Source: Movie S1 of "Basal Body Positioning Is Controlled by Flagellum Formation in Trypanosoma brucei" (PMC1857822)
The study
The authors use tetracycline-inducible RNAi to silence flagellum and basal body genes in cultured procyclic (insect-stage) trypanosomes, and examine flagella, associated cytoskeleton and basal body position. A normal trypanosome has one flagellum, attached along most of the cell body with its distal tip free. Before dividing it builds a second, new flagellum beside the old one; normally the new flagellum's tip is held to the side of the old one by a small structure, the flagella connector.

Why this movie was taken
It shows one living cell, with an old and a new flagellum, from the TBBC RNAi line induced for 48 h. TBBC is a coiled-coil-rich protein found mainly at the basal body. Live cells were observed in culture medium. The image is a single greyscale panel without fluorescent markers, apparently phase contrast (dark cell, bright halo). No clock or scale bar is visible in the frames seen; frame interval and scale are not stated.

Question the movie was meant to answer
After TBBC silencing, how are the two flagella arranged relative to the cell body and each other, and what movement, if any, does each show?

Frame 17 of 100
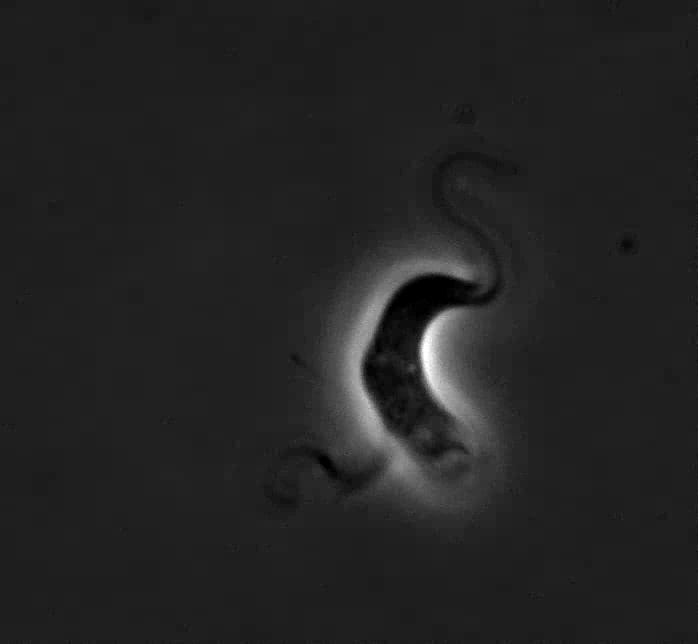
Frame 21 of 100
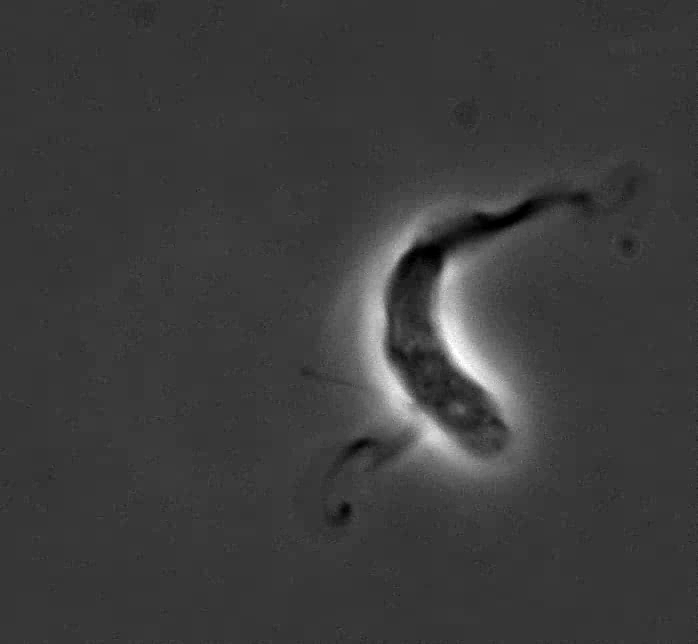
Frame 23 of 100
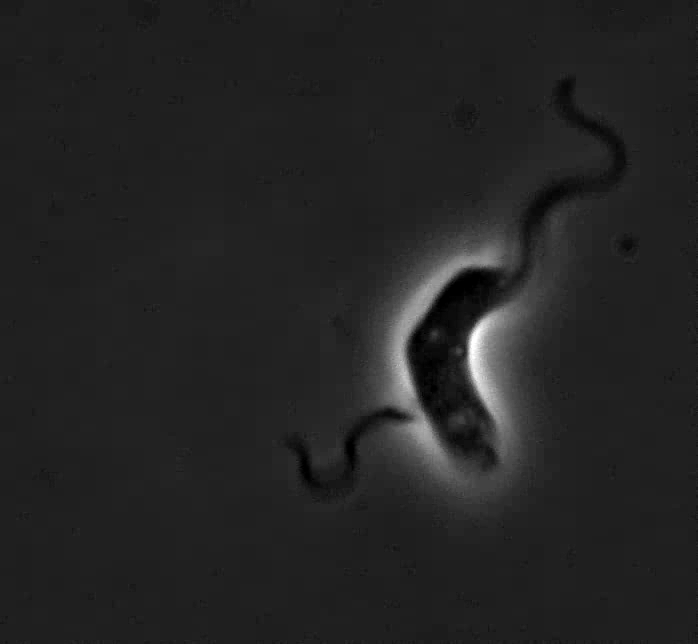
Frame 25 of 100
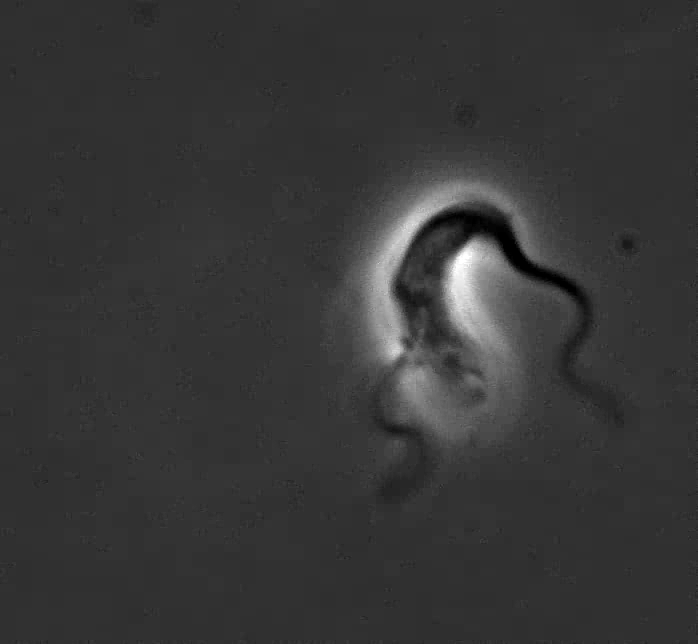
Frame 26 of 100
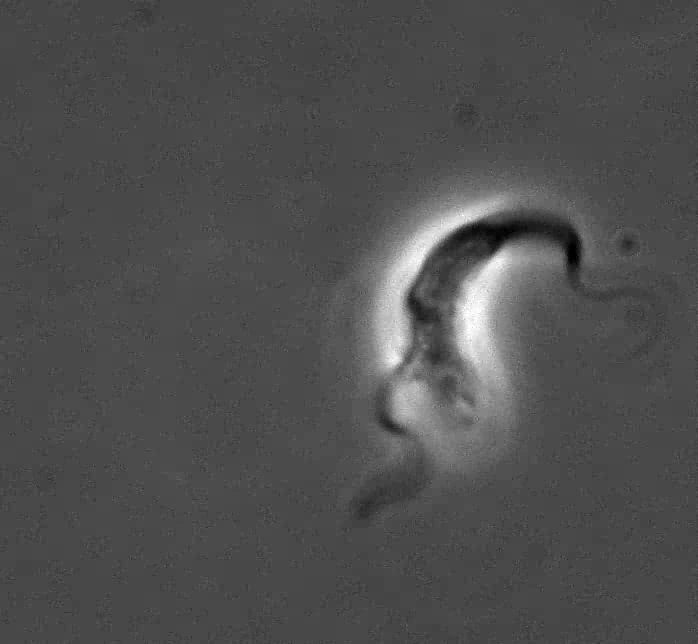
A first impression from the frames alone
The old flagellum's thin free-looking part is long, so its attachment may also be shortened. Seen: in frames 17, 60, 71, 75-77 and 94-100 a thin filament extends far beyond the thick taper, at times approaching the thick body's length. In frame 60 the body seems to end in a sharp point with a thin filament beyond. Known: a procyclic cell's flagellum is normally attached along most of the body, with only a short free tip. Inference: the old flagellum may be partly detached distally, or the body and its attachment zone may be short for the flagellum. The notes treat the old flagellum as normal, so a milder defect there could have been missed. A very thin body extension under the filament is the main alternative.

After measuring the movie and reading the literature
Old flagellum's long thin end looks ordinary
The long thin front end of this TBBC-depleted trypanosome is real, but both control cells filmed show a similar, slightly shorter one, and the paper's own measurements show no average shortening of the old flagellum's attachment zone; attachment in this one cell cannot be tested without a label.

What cannot be tested comes first: this live cell has no attachment-zone or membrane label, so whether its old flagellum is attached under the thin part is not seen. There is one depleted cell and two control cells.

The observation holds. The thin filament is present in 12 of 12 frames inspected and makes up 0.50-0.60 of the posterior-to-tip outline in 8 measured frames.

A similar thin anterior part is present in both control cells: 0.43-0.48 in Movie S2, 0.36-0.45 in Movie S3. Every value in the depleted cell exceeds every control value, which goes against calling them identical. With jittered anchors the ranges touch, and one control is unstable. One cell against two, differing in shape and possibly stage, cannot settle it.

The thin part does not look like one bare flagellum. The detached new flagellum gives a same-frame reference of 11.5-13 px. The distal old flagellum is 11-14.5 px, but nearer the body it is 15-19 px: wider in 8 of 8 depleted-cell frames and 5 of 5 control frames. Halo does not explain this: the new flagellum in a brighter halo stays at 10.5-13.5 px, in 5 of 5 frames. Two depleted-cell frames are weak, 80 in width under jitter and 100 in darkness. Thin body plus flagellum, then bare tip, is the inference; SEM shows such a narrow body in one depleted cell (Fig 5Db).

The paper holds the population test. Old attachment-zone length is 16.6±2.7 and 15.9±2.5 µm after 48 and 72 h against 15.7±1.7 in wild type: not shortened on average. A true defect, FLAM3 loss, takes free flagellum from 4.4 to 12.1 µm with a shorter zone.

Some images point the other way. Fig 5Da has a long free-looking old flagellum, and in Fig 5K the long, presumably old, flagellum lies off the extracted cytoskeleton, perhaps through extraction. Figs 5I (connected) and 5J (unconnected) both show long free ends.

One residue: the old flagellum averages about 2 µm longer than wild type, leaving 5.1 and 6.0 µm beyond the zone against 4.1. Without an uninduced TBBC control, line variation is as likely; normal procyclics elsewhere reach 22.8 µm.

Verdict: a true observation, most likely of ordinary anatomy. Shortened attachment is not supported on average and is untested in this cell.

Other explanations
(1) Slightly longer old flagellum with normal FAZ. For: 21.7±2.6 and 21.9±2.2 µm against WT 19.8±2.0; flagellum minus FAZ 5.1 and 6.0 against 4.1 µm (my subtraction of means); thin fraction higher than both controls. Against: no uninduced TBBC line tabulated; other normal procyclics reach 22.8 µm flagellum, 17.2 µm FAZ. Contributes: 0.25, compatible with the main explanation. (2) True distal detachment or shortened old FAZ in this cell. For: Fig 5K (1 cytoskeleton, 72 h; extraction damage possible); induced cells with deconnected or detached flagella in Fig S2B, which a daughter could inherit (inference); higher thin fraction. Against: normal mean old FAZ, two-step width. Fig 5I (connected) and 5J (unconnected) both have a long free end, roughly 8 and 8-10 µm by eye if at one scale: n=1 each, no clear difference. Likelihood 0.12. (3) Rolling and halo produce the sharp body point of frames 17, 23, 60; the same cell tapers smoothly in 32, 75, 80, 97. Likelihood 0.8 for that appearance only. (4) Cell stage or shape lowers the control fraction, e.g. the fatter body in S3: plausible, untested.

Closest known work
PMC1857822 (source, opened): nearest; measures old flagellum and old FAZ in this RNAi line, old FAZ not shortened. Left over: the live thin zone and the about 2 µm longer old flagellum are not discussed in the passages read. PMC4541047 (opened, passages): FLAM3 RNAi, procyclic: free flagellum 4.4±0.7 to 12.1±2.8 µm with shorter FAZ and body; same kind of defect as proposed, different gene, and FAZ shortens as it does not here. PMC6771564 (opened, passages): normal procyclic daughters differ in free flagellum; FAZ 13.2 to 17.2 and flagellum 20.1 to 22.8 µm during G1. PMC5993322 (KIN-E) and PMC11555346 (cAMP-BP1): search abstracts only, not opened.

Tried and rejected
Half-level width against background: broken inside the body, replaced by edge gradient and local FWHM. A 1.35 x tip-width onset was unstable (0.00-0.46 in TBBC), not used. Darkness of the new flagellum in frame 97 unusable (faint); darkness ratio varied 1.08-2.87 in TBBC, so only width is relied on. Halo widening was tested and not supported. Absolute length in Movie S1: no scale. Searches for an old-flagellum defect after TBBC or connector loss found none.

